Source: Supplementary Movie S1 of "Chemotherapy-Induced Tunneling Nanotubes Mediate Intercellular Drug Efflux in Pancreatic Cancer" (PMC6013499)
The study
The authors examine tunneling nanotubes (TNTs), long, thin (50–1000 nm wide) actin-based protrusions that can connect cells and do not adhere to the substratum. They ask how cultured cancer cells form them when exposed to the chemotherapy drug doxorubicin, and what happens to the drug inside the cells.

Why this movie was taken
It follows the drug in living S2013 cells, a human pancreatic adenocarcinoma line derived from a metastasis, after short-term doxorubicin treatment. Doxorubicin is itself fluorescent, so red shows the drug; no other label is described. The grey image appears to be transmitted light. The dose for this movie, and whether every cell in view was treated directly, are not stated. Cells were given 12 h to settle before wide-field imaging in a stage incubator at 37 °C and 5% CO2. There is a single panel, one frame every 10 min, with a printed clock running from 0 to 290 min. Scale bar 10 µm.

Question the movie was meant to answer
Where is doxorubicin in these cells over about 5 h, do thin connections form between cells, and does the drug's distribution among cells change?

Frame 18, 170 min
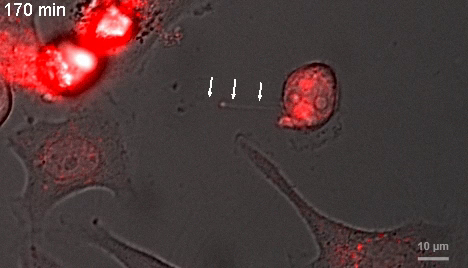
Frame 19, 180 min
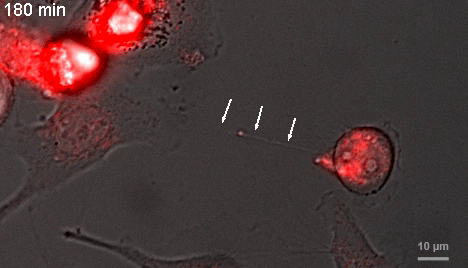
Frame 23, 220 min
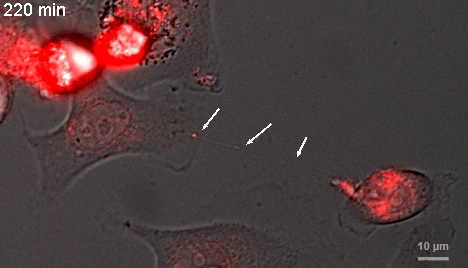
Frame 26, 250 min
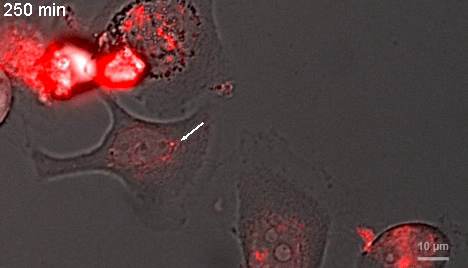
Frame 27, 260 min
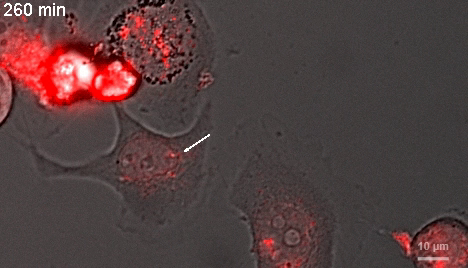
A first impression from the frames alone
The knob and the drug-positive dot may be two different objects, so the apparent 17 µm jump may not be cargo movement. Seen: at 220 min the clear strand runs from the bright dot at the neighbour's lamella to a small bead. By eye the bead lies only about 3-4 µm from where the knob was at 210 min, whereas the dot is about 17 µm away. The knob had been moving only a few µm per 10 min, and at 210 min a fainter strand already continued past it toward the neighbour. Inference: the bead may be the old knob, slightly displaced, and the dot a separate drug compartment at the neighbour's end of the thread. This would also explain why the dot is several times brighter than the knob. It weakens the reading that cargo slid or recoiled from the small cell and would allow the dot to be the neighbour's own endosome. A broken thread carrying its knob to the neighbour remains possible.

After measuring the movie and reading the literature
Drug-bearing knob likely snapped across on broken thread
In one event in one movie, the bright drug spot that suddenly appears at the neighbouring cell is most likely the knob that had been hanging on the thread, carried about 17 µm with a broken piece of that thread, rather than a second, separate drug spot.

A small, drug-rich S2013 cell crawls away from a flatter neighbour, trailing a thin thread with one refractile, drug-positive knob. At 210 min the knob is in the gap; at 220 min a redder dot sits 17 µm nearer the neighbour, and a strand runs back from it to a small bead. The first reader asked whether the bead, only about 4 µm from the knob's last position, is the knob, and the dot something else. This is one event between two frames; the break, the attachments and uptake are not imaged and cannot be tested here.

The geometry is as described, but the identities come out the other way. The knob is a bright core with a dark ring (+78/-24). The dot matches it (+81/-28); the bead does not (+24/-10), and has no detectable drug (R-G 0 vs 27). A swelling with the bead's look and almost no drug was already on the thread, 45 px behind the knob at 210 min; the bead is 43.5 px behind the dot. A contrast-preserving fit of the whole knob-thread-swelling strip gives misfit 3.55 at the dot, 5.29 at the bead and 3.33 for a known repeat of the object. Without the knob, the correlation is 0.63 at the dot, 0.34 at the bead, at most 0.31 at 25 random places. Debris fixed in both frames argues against drift.

The simplest account is that the thread, stretched by the departing cell, broke behind the swelling, and the front piece moved to the neighbour with its knob. The strand is plain from dot to bead and gone just past it. The dot then moves further into the neighbour.

Evidence against: the dot's drug signal is 2.5 times the knob's without general brightening; the knob-only template barely separates the candidates; the swelling's distance had changed from 38 to 45 px in the previous interval; and a faint spot behind the bead could stand in for the swelling. Focus, packing or fusion with a neighbour's vesicle could explain the extra red, since the knob's red already varied 2.5-fold between f20 and f21. I give two objects about 8%.

A separate fault: the '180 min' frame is the '200 min' frame with different arrows. Printed Fig. 5A appears to repeat it, although Supplementary Fig. 6 gives different values for those times.

The paper reports nanotube transfer; passages read do not mention breakage. Anthracycline in nanotubes and capture of bulges from broken trailing fibres are known. Movie S2 shows no comparable thread, so repetition is untested.

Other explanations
1. Two objects (first reader): bead = displaced knob, dot = neighbour's own endosome. About 8%. For: the bead is nearer; the knob template is nearly as good at the bead (0.76); a weak spot at (282,162) about 48 px behind the bead could stand for the swelling; the dot is redder; S2013 cells were dosed in suspension, so the neighbour probably has its own drug. Against: the knob would have to lose all measurable drug and about 70% of core contrast while a new object with its optical signature appears on the thread line; whole-pattern fit is poor.
2. Dot is neither the knob nor a resident spot, or the knob left the plane: about 5%; not excluded at 10-min sampling.
3. Active transport along an intact thread (paper's reading), as route: about 10%. Against: the swelling shifts together with the knob and the thread ends at the bead; cargo sliding on a fixed thread would leave the swelling behind.
4. Knob merged with a neighbour's drug vesicle on arrival: about 15%, compatible with identity; would explain the extra red.
5. Drift or splice at f22-f23: excluded by static marks and distinct frames. The duplicate concerns f19/f21 only.
6. Knob is a migrasome-like bulge or midbody remnant: open; no marker, no division seen in frames viewed.

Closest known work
Nearest for the mechanism: PMC11473597 (opened): migrasomes on tethers behind migrating cells detach and are engulfed by other cells; fibres break. Same: bulge on a trailing thread, break, capture. Differs: here the knob moved with the donor rather than staying behind; no marker.
Nearest for the drug: PMC5352373 (opened): daunorubicin with LysoTracker in TNTs of AML cells, passed on to untreated cells; no breaking thread in passages read.
PMC6013499 (opened): same event, described as TNT transfer.
PMC4476149 (opened): motile granules in TNTs and retraction fibres; no drug or rupture transfer in passages read.
PMC7994562 (opened): shed midbody remnants (200-600 nm) engulfed by non-sister cells; no drug or recoil.
PMC10718147, PMC12365025 (abstracts only): retraction fibres break and migrasomes are absorbed.
Left as new: only the combination, a drug-bearing knob delivered with a broken thread remnant, in one event.

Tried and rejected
Knob-only template NCC as deciding test: 0.84 vs 0.76, too close because NCC ignores contrast; replaced by contrast, drug content and whole-strip fit. First automatic peaks in f22/f23 locked on to drawn arrows, discarded. Ridge sd of some segments inflated by arrows. General brightness change as the cause of the redder dot: not shown. f19 as independent time point: duplicate. Donor centroid in f17 is a wrong cell, not used.

